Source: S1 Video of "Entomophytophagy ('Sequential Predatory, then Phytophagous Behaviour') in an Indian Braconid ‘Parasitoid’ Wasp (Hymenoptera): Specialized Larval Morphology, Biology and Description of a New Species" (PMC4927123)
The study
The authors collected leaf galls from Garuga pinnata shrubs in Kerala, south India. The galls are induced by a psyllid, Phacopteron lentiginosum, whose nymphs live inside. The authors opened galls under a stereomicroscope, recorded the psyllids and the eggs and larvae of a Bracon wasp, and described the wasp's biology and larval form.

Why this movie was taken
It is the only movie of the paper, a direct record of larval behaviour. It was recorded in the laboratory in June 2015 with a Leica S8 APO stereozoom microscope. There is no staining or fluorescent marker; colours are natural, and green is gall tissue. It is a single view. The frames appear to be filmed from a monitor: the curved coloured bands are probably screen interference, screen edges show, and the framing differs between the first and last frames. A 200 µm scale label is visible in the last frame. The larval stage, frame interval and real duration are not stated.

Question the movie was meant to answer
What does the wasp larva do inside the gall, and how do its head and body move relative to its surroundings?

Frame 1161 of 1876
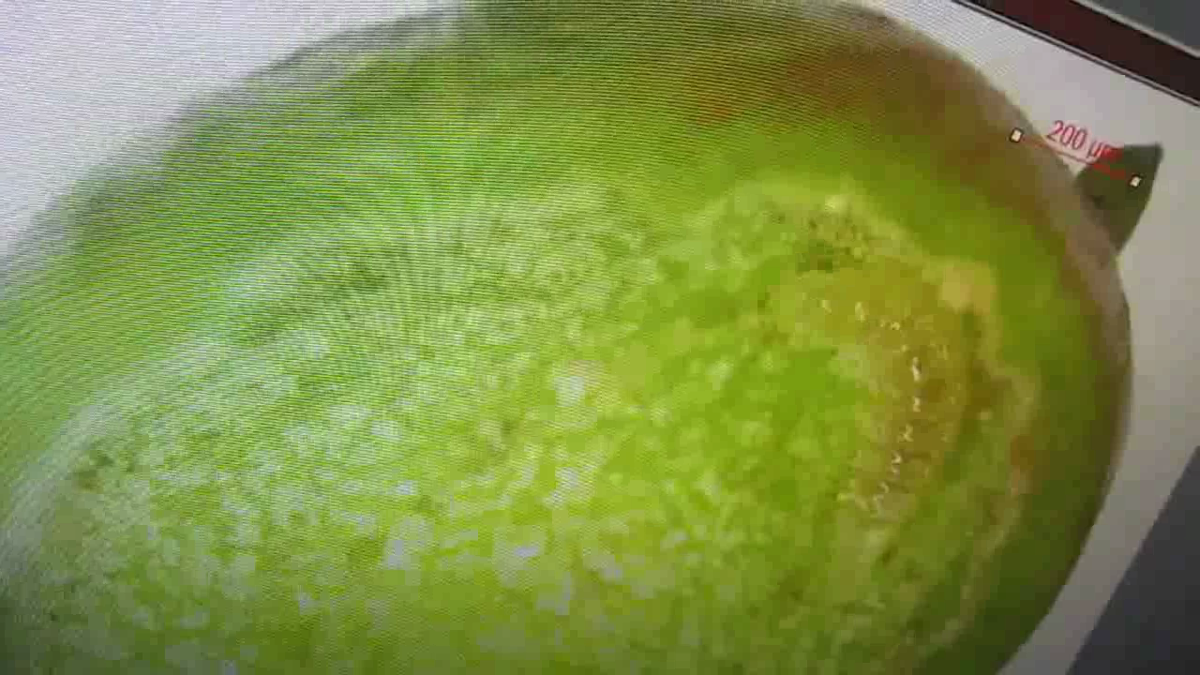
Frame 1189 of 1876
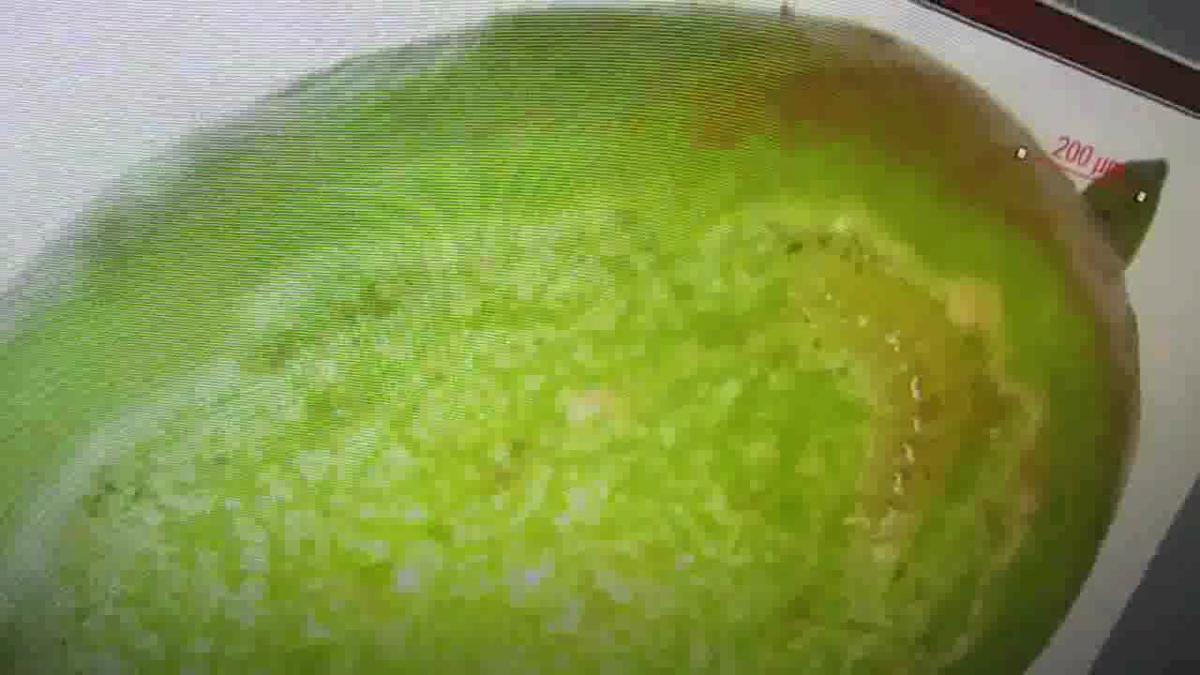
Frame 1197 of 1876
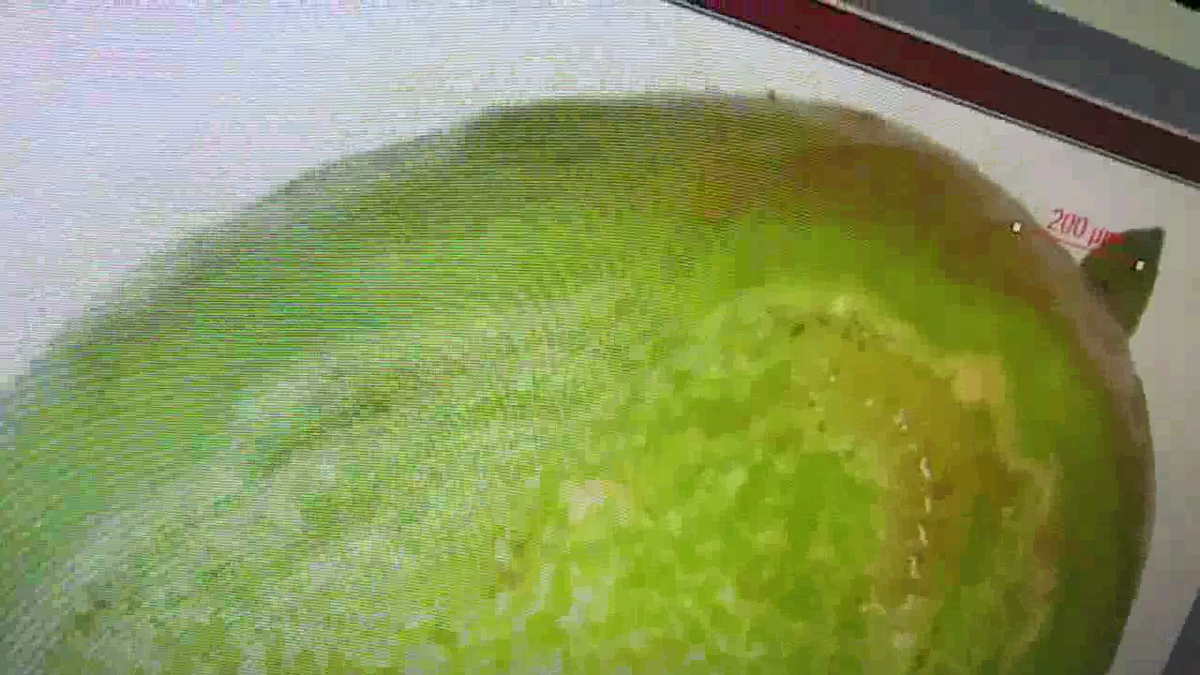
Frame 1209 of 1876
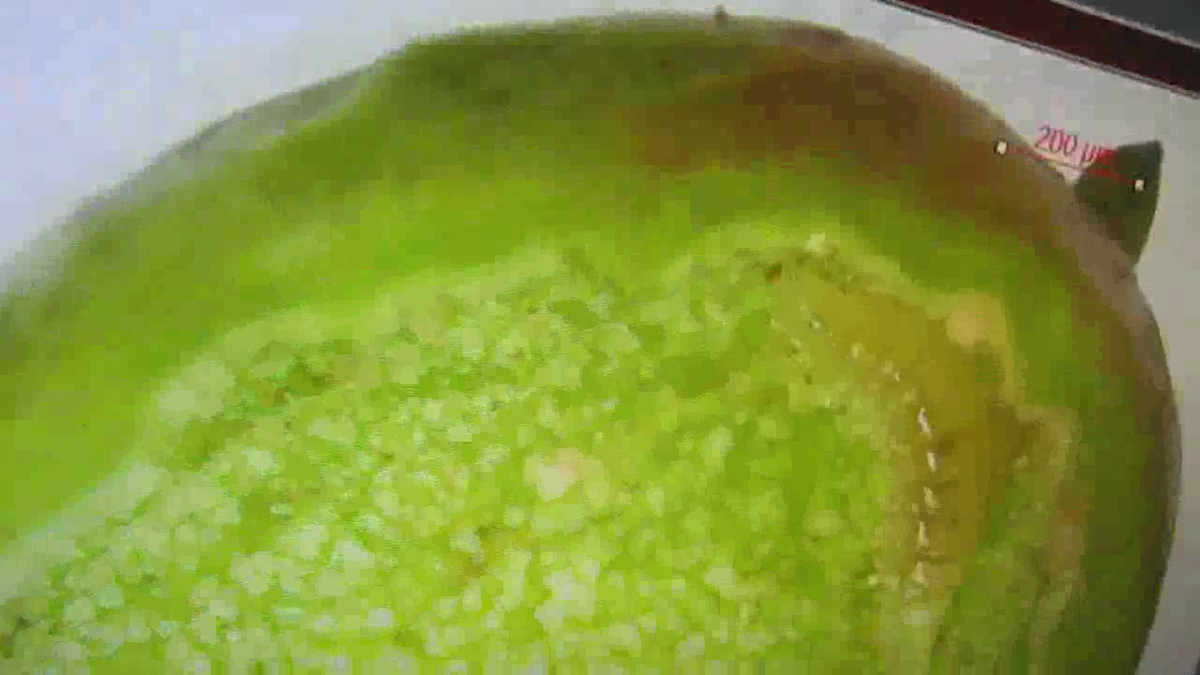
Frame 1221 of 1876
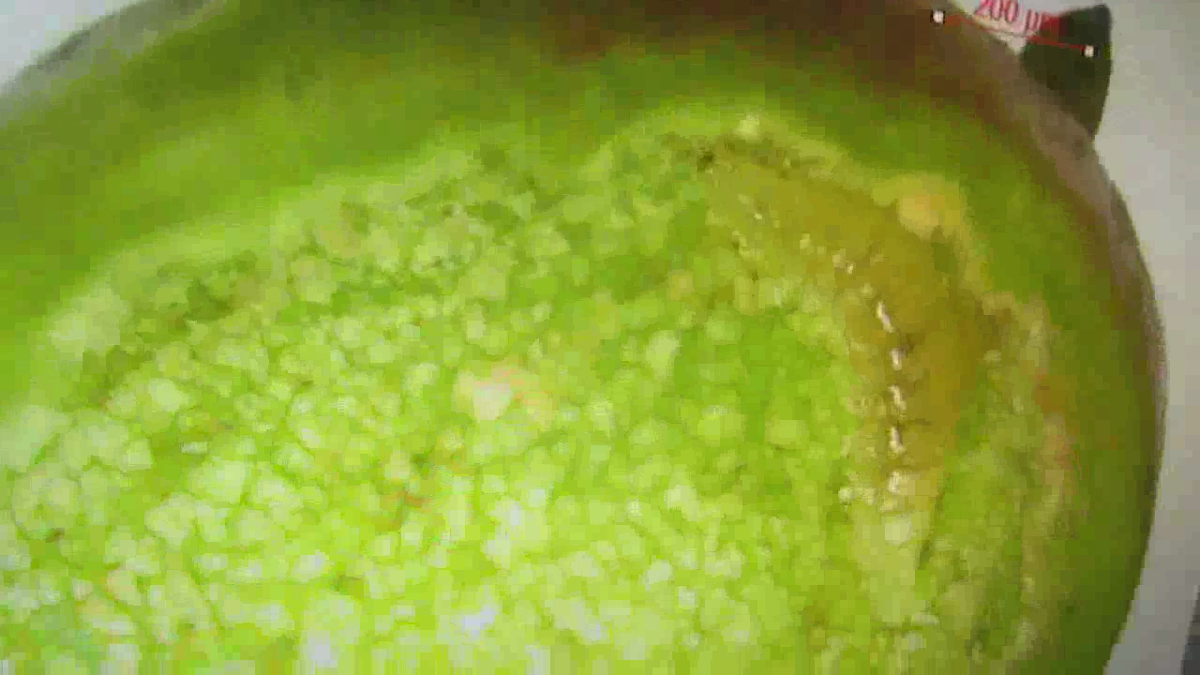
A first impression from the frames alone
Larva settles with its presumed head on living gall wall and no psyllid in view: possible plant-feeding by a member of a mostly parasitoid group. Seen: after contacting the pale lump (about 813-925) the larva turns along the margin, and its presumed head stays at one patch of lining for roughly 800 frames, with only small shifts. No recognisable psyllid is there. Known: most braconids eat insects, but some Bracon larvae use other foods, including seeds. Inference: a larva that leaves open space and holds its mouth region on fresh parenchyma could be grazing, tasting, or switching to plant food after a host is finished. Mandible strokes, swallowing and tissue loss are not resolved, so feeding is a hypothesis. Sheltering in a corner is the main rival.

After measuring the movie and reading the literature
Wasp larva works at gall wall, as reported
One wasp larva crawls to the end of its opened gall and keeps its head against the plant wall, in a clip that the authors themselves published as showing the larva feeding on gall tissue.

Most braconid wasps grow up on other insects. The first reader saw this larva settle with its presumed head on living gall wall and suggested it might be eating plant tissue. The movie was published to show exactly that.

The limits come first. This is one larva in one gall, filmed from a monitor. Mandible strokes, swallowing and loss of wall tissue cannot be resolved, so the clip alone cannot prove eating. Dark specks were at the contact site before the head arrived, and sheltering or searching would look much the same.

What can be seen is the move to the wall and the stay there. With frames registered to the gall, the larva's front is absent from the main line on the lining before frame 985 and reaches about 130 px by 1097-1113. Three parallel lines agree at the two looser thresholds; one detects nothing at the strictest. Two of three control lines stay at zero and the third gives a small steady offset. A retreat and return of the head is clear on the main line but weak or inconsistent on the other two. After frame 1217, screen interference spoils the measure, and the stay to the end rests on aligned pictures. The end on the wall is the blunt head, not the pale tapered tail.

Two corrections follow. No psyllid is visible at the contact site, but the chamber is not empty: a white waxy body with leg-like projections lies on the floor and drops out of view only because the camera pans. It resembles the waxy nymphs of Fig 4; I infer a nymph, its remains or a cast skin. Also, the 200 um label would make the larva about 0.55 mm long, shorter than the species' 0.8-0.9 mm egg, so it is not a usable scale.

The case for feeding is the paper's own. Its title names sequential predatory then plant-feeding behaviour, the caption says the video shows phytophagous feeding, and the text reports direct observation and chewed plant fragments in larval guts. A later paper on a predatory Bracon cites it so.

The interpretation is therefore right for the species and likely for this clip, but it is the source paper's headline. All seven figures were opened; none shows plant feeding. The leftover point, that a psyllid-like body remained in the gall, is weak: Fig 5 already plots final-stage larvae in galls with live psyllids, and the authors leave obligate versus facultative plant feeding open.

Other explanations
1. Sheltering in a corner of an opened, lit gall. For: the larva follows the margin and stays; nothing in the pixels excludes it. Against: the authors, who watched live, report feeding. About 0.13 as the whole story; it may coexist with feeding.
2. Searching for prey. For: the species seeks out nymphs in the gall. Against: no nymph at the wall, and the larva moved away from the waxy psyllid-like body. About 0.05.
3. Choosing a cocoon site. For: cocoons are attached to the inner wall. Against: no silk visible. About 0.02.
4. Camera or screen artefact. Rejected for arrival: it survives registration and is absent on 2 of 3 control lines, the third giving a steady offset rather than an arrival. Brightness and texture changes after frame 1217 are artefacts.

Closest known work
PMC4927123 (source, opened): same movie, same claim, plus gut-content evidence; nothing of the main finding is left as new. 
PMC8810843 (Bracon predatorius, passages opened): same genus, leaf galls, but wholly predatory on mites; it cites B. garugaphagae as the entomophytophagous case and B. phytophagus as a pure seed predator. 
B. phytophagus and B. zuleideae seed feeding: known here only as cited in those papers, originals not opened; no prey phase. 
PMC13562751 and PMC7686688 (search abstracts only): gall feeding in other wasp families.

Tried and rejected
The first ORB run gave no output and was redone at coarser stride. Window correlation did not separate head from wall controls. Front tracking after frame 1217 was rejected because the control fails too. My earlier 50-60 px sweep was downgraded: on parallel lines it ranges from about 2 to 45 px depending on line and threshold, and one line detects nothing at the strictest threshold. The dark line beside the head as a bite mark was not accepted. The 200 um label was rejected as a scale. Movement of the psyllid-like body was not measured.

